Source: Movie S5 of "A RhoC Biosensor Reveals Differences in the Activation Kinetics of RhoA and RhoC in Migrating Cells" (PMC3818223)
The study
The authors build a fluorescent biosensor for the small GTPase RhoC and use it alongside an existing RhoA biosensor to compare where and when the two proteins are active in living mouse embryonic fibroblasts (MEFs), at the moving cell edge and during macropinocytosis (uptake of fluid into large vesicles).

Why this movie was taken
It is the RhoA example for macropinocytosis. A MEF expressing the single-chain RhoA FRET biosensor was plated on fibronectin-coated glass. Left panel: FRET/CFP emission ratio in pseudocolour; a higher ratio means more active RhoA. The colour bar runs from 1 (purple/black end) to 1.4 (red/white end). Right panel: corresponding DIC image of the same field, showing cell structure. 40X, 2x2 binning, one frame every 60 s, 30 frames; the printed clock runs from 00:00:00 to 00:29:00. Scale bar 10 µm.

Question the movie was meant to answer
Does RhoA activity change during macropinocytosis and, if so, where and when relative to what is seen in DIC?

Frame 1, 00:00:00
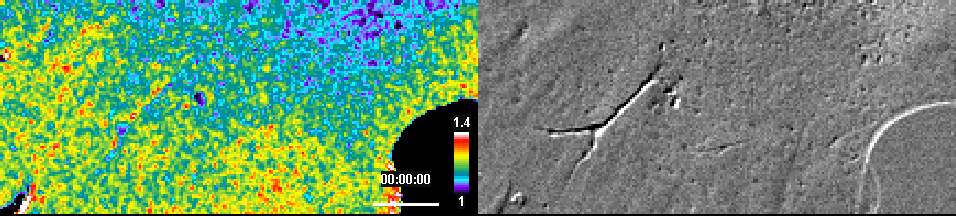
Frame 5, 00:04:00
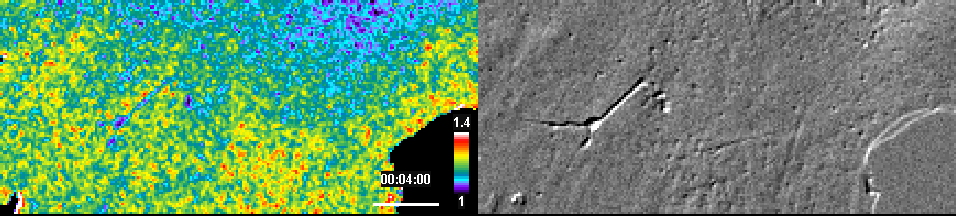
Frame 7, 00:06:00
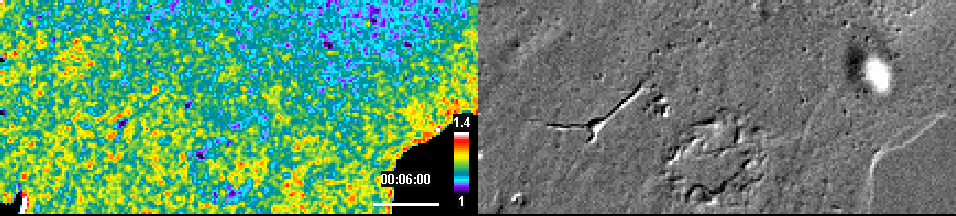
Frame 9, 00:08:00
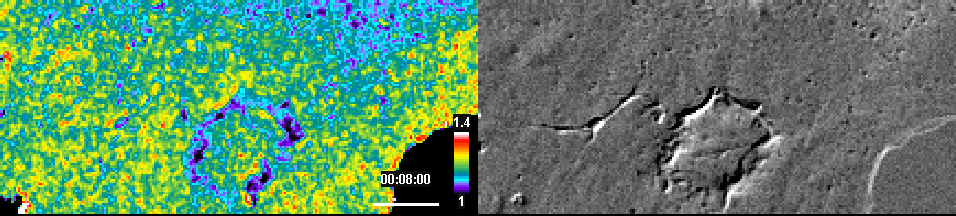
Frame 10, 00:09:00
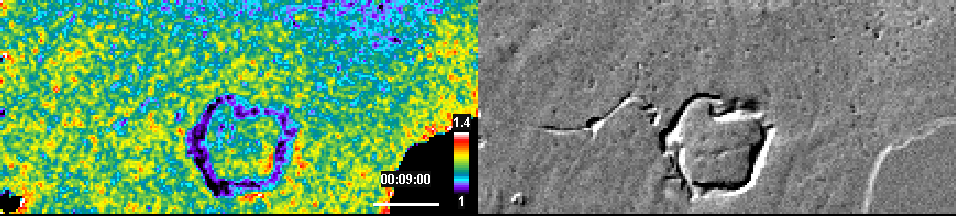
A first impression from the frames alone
The ratio may vary inversely with local cytoplasm thickness, giving one non-signalling explanation for most of the pattern. Frames: the thin margins read high, the tall ruffle wall reads lowest, and the fluid-filled vesicle, which should exclude cytosolic sensor, reads high. A broad interior region reads low. Established: a single-chain sensor fixes donor/acceptor stoichiometry, but background subtraction, bleed-through, autofluorescence and focus can still bias a ratio with signal intensity. Inference: an intensity- or thickness-dependent bias would give the same signs at all four places. The gradual rise at 14-16 min, when vesicle size changes little, and the low small beads argue against it as the full explanation.

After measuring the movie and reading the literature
Cell thickness may explain part of RhoA map
In one filmed cell the RhoA signal is high where the cell is thin and low where it is thick, but the vesicle left after fluid uptake shows no sign of being dim, so thickness alone is probably not the whole explanation; the raw images needed to settle this were not published.

The tests that would settle this come first, because they cannot be run: raw CFP, a volume marker and an inert sensor over the ruffle wall are not published. Brightness below is inferred from noise.

Seen, in one cell and one event: the edge reads about 1.21 and falls inward; the ruffle wall falls to 1.04-1.07 against 1.16 nearby, clipped at the display floor; the vesicle core reaches 1.30 against 1.13. DIC, independent of the sensor, shows the wall optically thick and the vesicle and margin thin. So the signs agree, as the first reader said. A weak ratio-DIC correlation, however, exists before any ruffle.

Dimmer pixels give noisier ratios. Low-ratio interior is quieter in this cell (r 0.32-0.42), but the trend flattens above about 1.13. Noise and ratio rise together toward the edge in 2 of 2 RhoA edge movies. The high margin appears in 4 of 4 other ratio movies; a steady fall inward in only 2 of 4. This fits an intensity-linked bias added to possible true edge activity. It is a known artefact (PMC8418531), and the source distrusts its outermost pixels.

The vesicle is the likely exception. The noise test flags the RhoC vesicle, which is known to be dim because it is masked. The RhoA vesicle is never noisier than the median control disc in 18 settings. My earlier, stronger claim that it beats every control fails: with DIC tracking 3-11 of 100 controls match it in the original window, and up to 14 of 80 or 15 of 107 elsewhere, and its rim is noisier than its surroundings. So 'not detectably dim' stands, 'brighter' does not. The ratio within its outline climbs over frames 15-17 at constant DIC area.

In the one RhoC event the cup is high although the margin is high too. That argues against one rule within that cell, but it is a different sensor and the DIC correlation there is near zero.

The authors' T19N control cuts both ways: the RhoA burst falls from 29.35% (n=14) to 15.66% (n=12). About half depends on the nucleotide state; the rest could be shape, recruitment, registration or a mutant that is not fully inert. I found no T19N value for the RhoA wall dip, and my extrapolation there was inconclusive.

Verdict: the observation is confirmed. Thickness bias is plausible at margin and interior, undecided at the wall, and unlikely to be the main cause at the one vesicle examined. The mechanism is untested and the general artefact already in print.

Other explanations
1. Thickness/intensity bias explains all four sites (about 15%). For: four agreeing signs; T19N RhoA keeps a 15.66% vesicle burst. Against: vesicle not detectably dim, rise at constant size, S6 cup sign.
2. All true RhoA activity (about 25%). For: T19N halves the burst, 15.66% (n=12 events) against 29.35% (n=14); high margins in 5 of 5 ratio movies are also what the authors expect biologically. Against: half the burst remains in T19N, though that mutant may not be fully inert; no T19N value found for the RhoA wall dip.
3. Misalignment or parallax between the two cameras (about 5% as main cause). For: orange fringe outside the lower wall, frames 10-11; split S6 vesicle. Against: simultaneous, calibrated cameras; the RhoA vesicle is uniformly high and the wall low all round.
4. Decoding/display error: rejected for the highs; clipping does limit wall depth.
Percentages are judgements.

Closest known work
PMC8418531 (opened) is nearest: noise and background errors create false ratio gradients in thin cell regions, shown with two non-interacting fluorophores; sign depends on channel errors. Same: thin-margin bias. Left over: only its application to one macropinosome, where a vesicle seems not to follow it.
PMC3818223 (source, opened): same event and T19N burst control; no thickness account in passages read.
PMC5380344 (abstract only): RhoA FRET at phagocytic cups, up just before ingestion; different process.
PMC8355319 (abstract only): 3D macropinosome formation; its abstract opening mentions no RhoA ratio.
Pertz et al. 2006 (Nature), cited for the ring/vesicle pattern: not found in search, not opened.

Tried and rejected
My first result, vesicle quieter than 411 overlapping discs, was overstated: the discs overlapped and the vesicle was centred using the ratio itself. Redone with spaced discs and DIC tracking, 'not noisier' survives and 'brighter' does not. S6 box-wide DIC correlation was near zero (r -0.17 to 0.20), so the high cup rests mainly on the images. In the dim S6 vesicle, high and low halves have equal noise (0.0245, 0.0255), so noise does not predict ratio there. A size measure limited by its box was replaced by segmentation. Wall extrapolation was inconclusive. S7 has no ratio map.

